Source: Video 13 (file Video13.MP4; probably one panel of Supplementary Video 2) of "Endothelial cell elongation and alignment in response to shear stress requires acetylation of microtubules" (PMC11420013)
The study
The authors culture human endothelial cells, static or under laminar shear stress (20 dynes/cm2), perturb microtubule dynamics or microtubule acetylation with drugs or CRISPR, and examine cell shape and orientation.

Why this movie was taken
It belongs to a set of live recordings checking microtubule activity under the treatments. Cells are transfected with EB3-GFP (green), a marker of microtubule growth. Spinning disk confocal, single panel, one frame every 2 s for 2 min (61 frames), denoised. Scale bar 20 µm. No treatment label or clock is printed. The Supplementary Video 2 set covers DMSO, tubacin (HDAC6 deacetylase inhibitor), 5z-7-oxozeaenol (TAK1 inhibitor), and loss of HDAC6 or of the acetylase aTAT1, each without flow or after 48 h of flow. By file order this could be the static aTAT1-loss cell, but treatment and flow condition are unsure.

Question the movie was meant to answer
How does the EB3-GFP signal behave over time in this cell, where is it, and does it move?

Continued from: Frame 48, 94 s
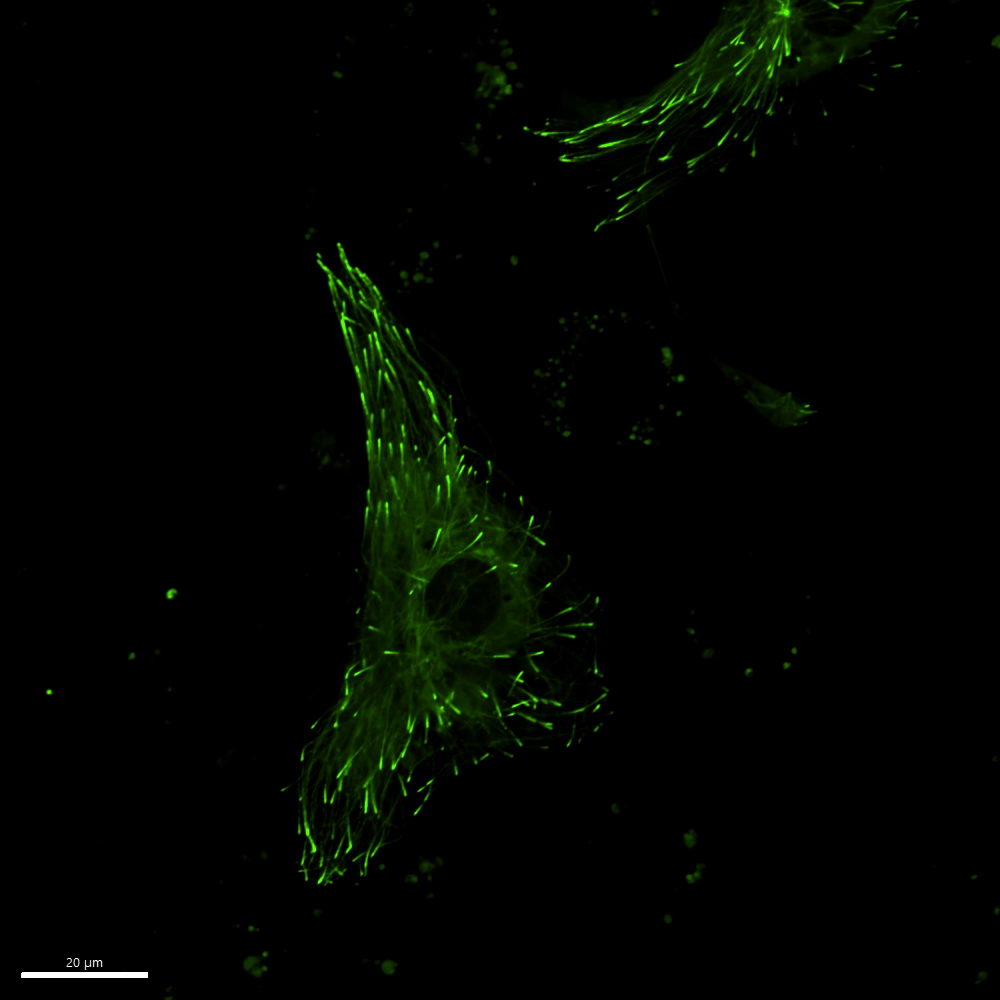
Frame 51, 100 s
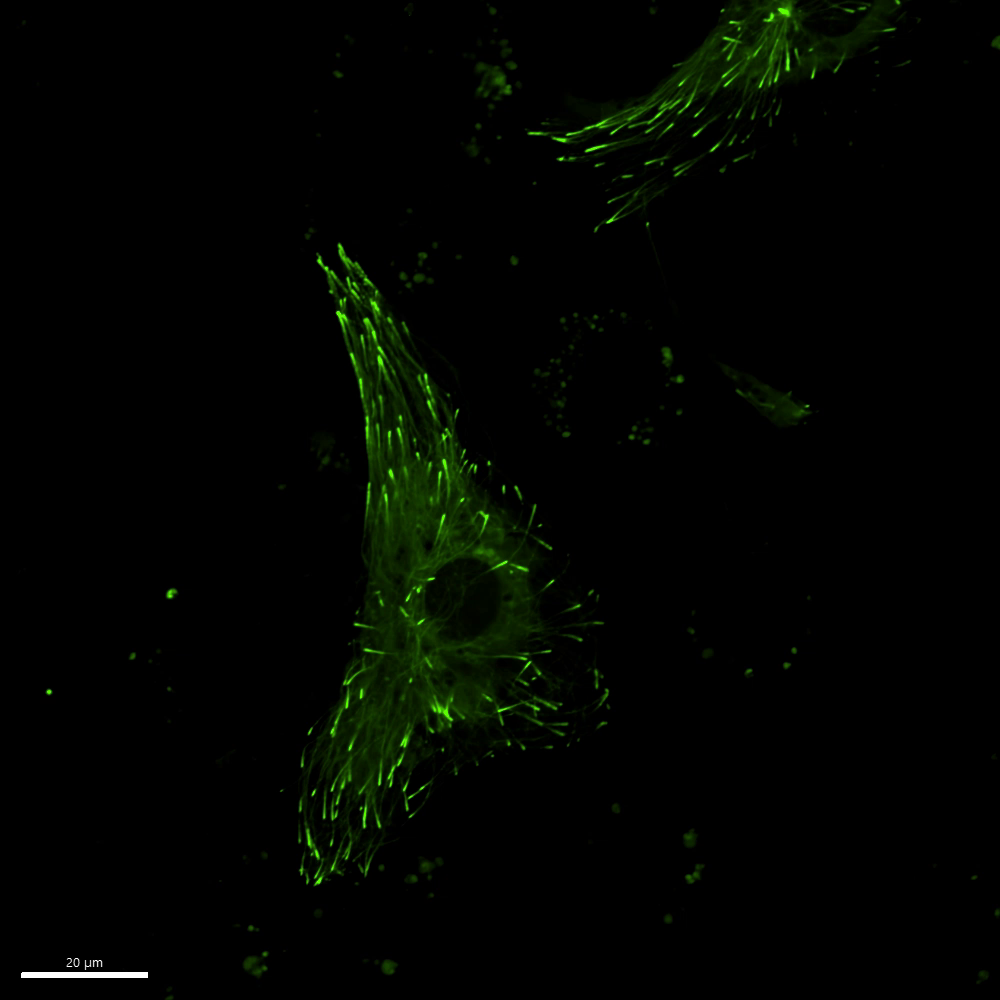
Microtubules keep growing at the same overall pace, and several ends reappear on the bundle side of the nucleus. From 96 s, short EB3 signals emerge near the old vertex and just below it, on several headings. The fading at 94 s was therefore a lull. This area probably releases or rescues ends repeatedly, though the scattered positions don't identify a single origin, and entry into focus is possible.

Two ends there that already pointed at the long, straight border advance about 2–3 µm, while one below the nucleus runs about 3 µm toward the broad margin (up to 0.5 µm/s). The end from the upper nuclear rim gains another 3 µm or so. Its front now looks hooked, because it either bends or meets a second end. Below the nucleus, EB3 concentrates in a compact cluster, probably as ends slow or converge well inside the margin.

At the small patch's blunt end, the slight extension withdraws by 100 s as its EB3 fades, which favours brief end growth over lasting protrusion. EB3 brightens again where the strand joins the neighbour, probably another arriving end. The outlines hold.

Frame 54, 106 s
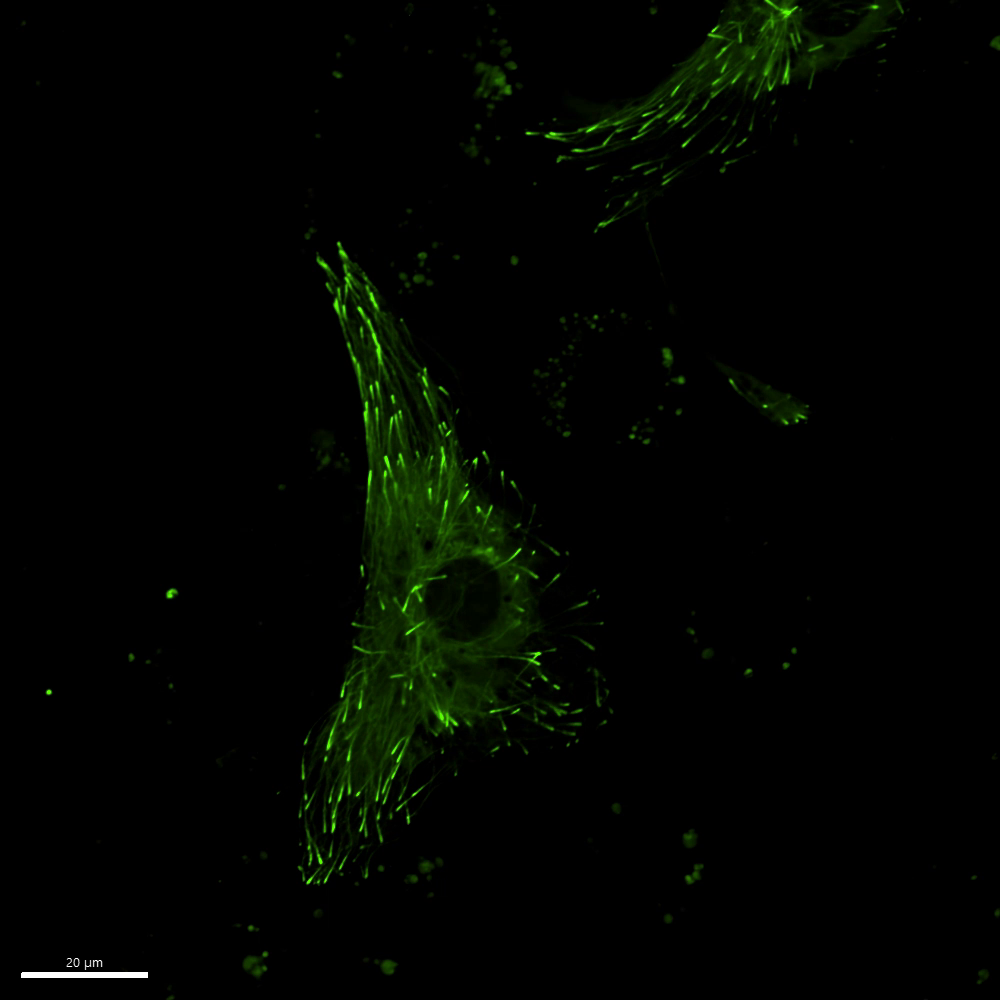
Microtubules keep polymerizing at the same overall pace, and plus ends again leave the area of the old vertex. One short end seen there at 100 s extends about 2 µm across the upper nuclear edge, close to the route the earlier arm took. It may be following that arm's track or regrowing on it. Two others grow down from the same place on diverging headings, one along the bundle and one along the nuclear rim. All three trails lead back to within about 1 µm of the old vertex, which again favours a fixed origin over scattered rescues.

At the opposite nuclear rim, two ends diverge, one climbing nearly 3 µm in 6 s (almost 0.5 µm/s) and the other about 2 µm toward the broad margin. The hooked front above now looks like two separate tips, favouring a meeting of ends over a bend. The cluster below the nucleus remains EB3-positive but advances only about 1 µm, probably because its ends have slowed without losing their caps.

In the small patch, a comet brightens toward the strand, while EB3 fades where the strand meets the neighbour. The outlines hold.

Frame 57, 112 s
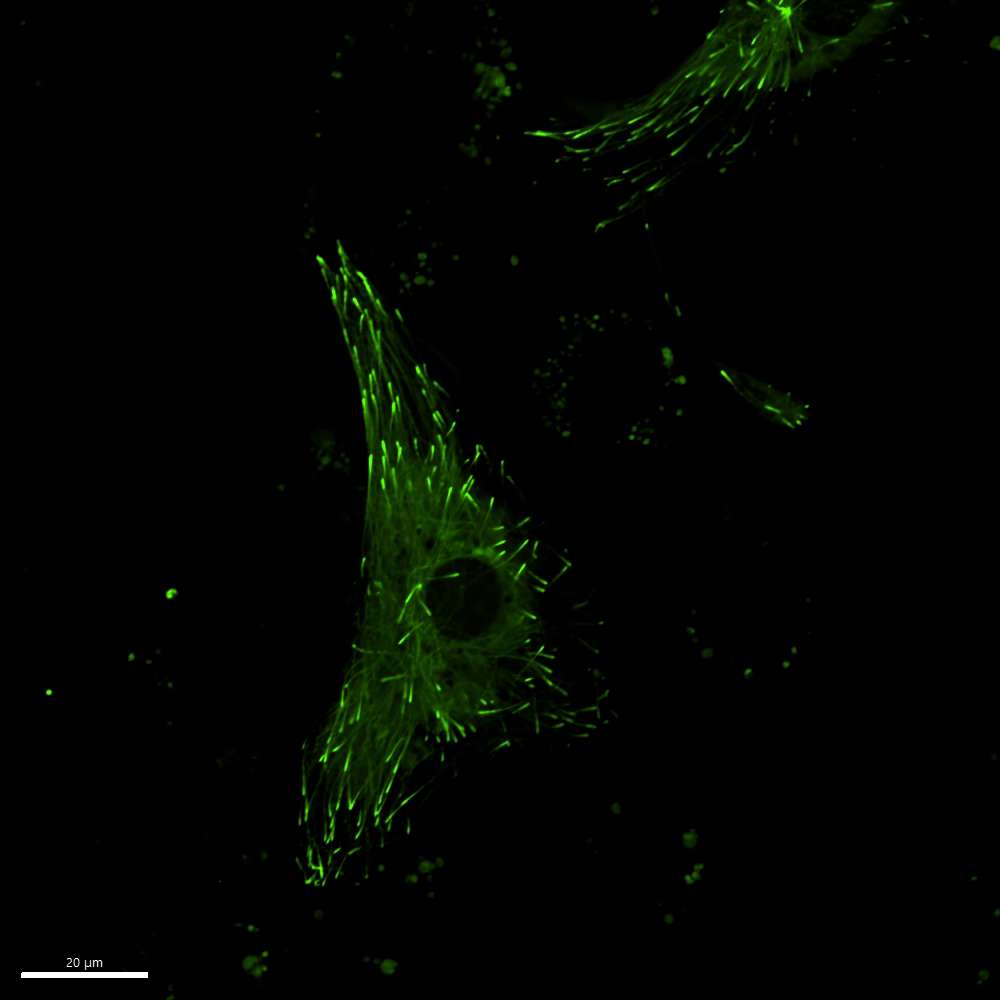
Microtubules keep growing at the same overall pace, and the area beside the nucleus again looks like a shared starting site. The vertex stays put while three ends lengthen away from it on different headings: one adds nearly 2 µm in 6 s (0.3 µm/s) across the upper nuclear edge, one about 2.5 µm down the bundle-side rim, and one about 2 µm toward the straight border, with a second EB3 segment following it from the vertex. This repeated divergence favours a fixed origin, perhaps the centrosome or Golgi, though rescue on old lattice is still possible.

Below the nucleus, the slowed cluster spreads into separate comets that advance about 1.5 µm, so most of its ends kept their caps and grew on. At the broad margin, two ends meet at an angle with EB3 still on both.

In the small patch, the comet at its taper brightens and gains about 2 µm toward the strand. Within the strand, EB3 reappears at about 108 s and splits into two ends: one grows toward the neighbour and the other toward the patch. Growth here is therefore bidirectional, and some microtubules probably start or are rescued inside the strand itself. The outlines hold.

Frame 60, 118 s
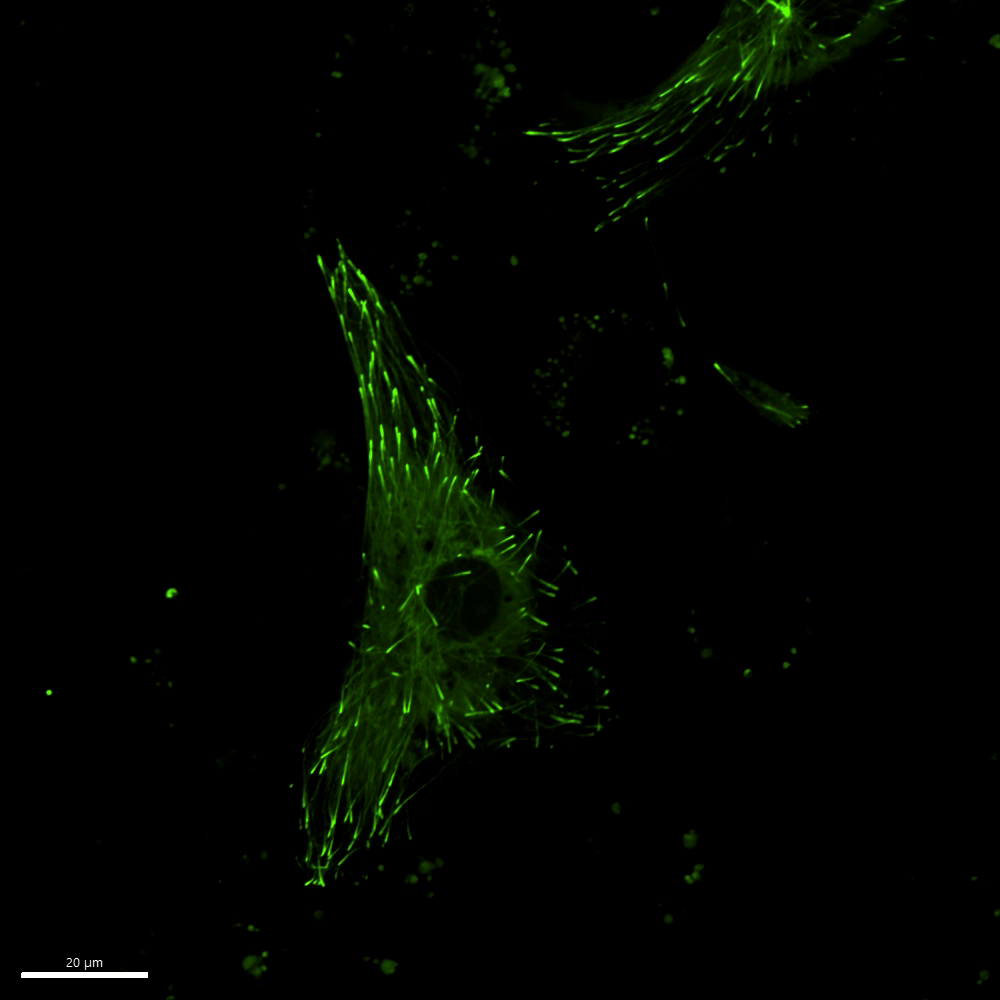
Microtubules keep polymerizing at the same overall pace, and ends leaving the vertex beside the nucleus now make the strongest case for a shared origin. The vertex stays EB3-bright and fixed while ends grow from it in three directions: one gains about 2 µm in 6 s across the nuclear edge (0.35 µm/s), another about as much down the bundle-side rim, and a third about 1.5 µm toward the straight border. This third one follows the track of an earlier end, which has lost its EB3. Random crossings would be unlikely to produce this repeatedly at one point, so the vertex is probably a centrosome or Golgi site, though dimmer than the neighbour's focus; without a marker this stays unproven. In other endothelial cells, EB3-GFP tracks reveal the centrosome as a radial focus [PMC5898915].

Below the nucleus, ends from the formerly slow cluster advance up to about 2 µm and keep their caps. Above it, a pair grows 2–2.5 µm toward the upper broad margin.

In the small patch, the taper's comet advances 1.5 µm toward the strand. In the strand, two signals move 1–1.5 µm closer to the neighbour, while the end heading for the patch gains nearly 2 µm, so the pair that split at 108 s keeps diverging. The outlines hold, so microtubule ends turn over without changing cell shape.

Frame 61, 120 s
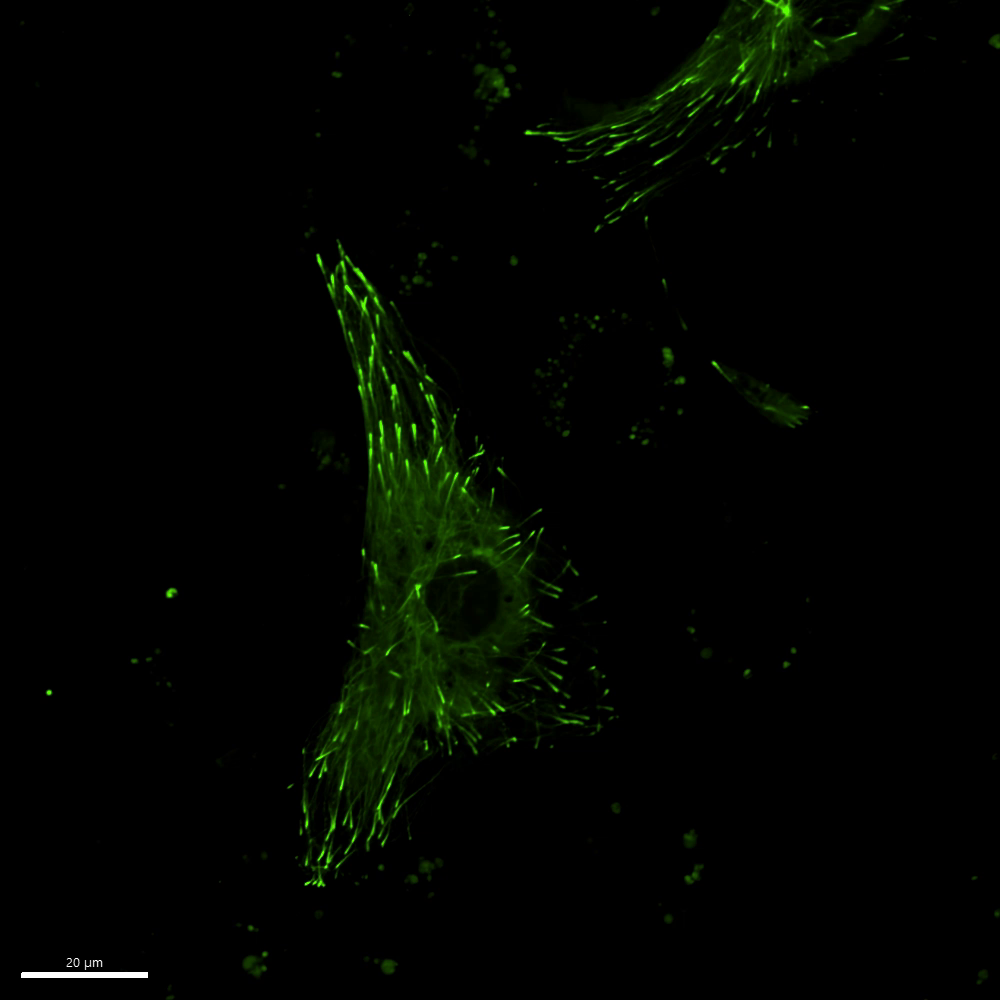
Microtubules keep polymerizing to the end of the recording, and the arms leaving the vertex beside the nucleus now differ in fate. The one crossing the nuclear edge gains nearly 1 µm in 2 s (almost 0.5 µm/s). The bundle-side arm advances slightly less, its tip dimmer and turning down along the nuclear rim, while the third, toward the straight border, loses most of its EB3, probably as its cap weakens. The vertex stays bright, with a short signal pointing down from it that may be another end starting. This still favours a centrosome or Golgi origin, without proving it.

The pair above the nucleus gains about 0.8 µm toward the upper broad margin, and the taper's comet in the small patch about 0.5 µm toward the strand. In the strand, the two ends that split at 108 s are still moving apart.

Across two minutes, EB3 marks ends that mostly grow outward and turn over within a nearly fixed outline. Averaged over whole runs they grow at about 0.2–0.3 µm/s, with faster stretches of 0.4–0.5 µm/s. Without a confirmed treatment or a control, this can't be read as an effect of acetylation or flow.

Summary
Endothelial microtubules grow by adding GTP-tubulin at their plus ends, and EB3 binds that young cap until the lattice matures, so each comet marks a polymerizing end. In this cell, ends grew throughout the 2 min, mostly outward along parallel bundles into two tapered ends and fanning across the broad margin. About 95% of tracked runs in the central cell headed away from the site beside the nucleus. Across both cells, runs averaged about 0.27 µm/s (middle half 0.21–0.32). Interior comets I followed often reached 0.3–0.5 µm/s, with slower spells (42 s, 66 s) and one burst above 0.5 µm/s (70 s).

Ends stopped well inside the cell (16 s, 54 s) or grew along the edge (22 s). Many faded at the margin (10–22 s, 78 s), probably through cap loss, but slow focus shifts also dimmed this thin region, so how many were lost is unsure. Several met other microtubules and kept growing (30 s, 46–50 s, 86–94 s). Ends repeatedly left a fixed site beside the nucleus (0–10 s, 20–30 s, 54–78 s, 106–120 s), probably a centrosome or Golgi. Tapered tips stayed EB3-rich and outlines nearly fixed, so individual microtubules turned over while array and cell shape persisted.

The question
The movie answers the descriptive question clearly. EB3-GFP sits mainly in comets at microtubule ends, with faint signal along the lattice and in the cytoplasm. It is densest in the tapered ends and scattered over the broad margin (0, 30, 60, 94 and 120 s). It moves: successive frames show comets advancing head first, mostly outward, from 4 s to 120 s, while others fade or appear. The movement reflects binding to newly added tubulin, not transport of EB3 along microtubules. Comet number and run speed showed no clear trend over the 2 min. Brightness at the thin margins did change, but in step with focus, so it isn't evidence of altered growth. Whether treatment or flow changes growth is not answered, because the condition is unconfirmed and there is no control.

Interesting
1. The vertex beside the nucleus stayed within about half a micrometre and released ends on several headings, some following one another on the same track (60–78 s, 106–120 s), with a lull at 94 s. It could be a centrosome or Golgi site that nucleates in bursts, or a place where old microtubules are rescued. In cultured human endothelial cells the centrosome was the major site of regrowth after nocodazole washout [PMC5898915]. A fixed origin is likely; its identity is uncertain. Image EB3 with centrin and a Golgi marker, then follow regrowth after nocodazole washout.

2. Microtubules in the thin strand seem to start within it. One end appeared part-way along at 22 s and grew toward the neighbour until it stalled at 60–66 s, and at 108 s two ends left nearly the same place in opposite directions. The patch also has ends growing both ways (54 s). The strand and patch may hold minus ends far from the centrosome, or old microtubules may be rescued there. The directions are sure, continuity between strand, patch and neighbour only moderately so. Use a membrane dye, CAMSAP2 imaging and photobleaching across the strand.

3. Ends that reached the edge either lost EB3 (50 s, 66 s) or kept growing along it (16 s, 22 s). Local adhesions or cortical capture proteins may decide which. The differing outcomes are fairly sure, the cause a guess. Image EB3 with paxillin and CLASP, then deplete CLASP.

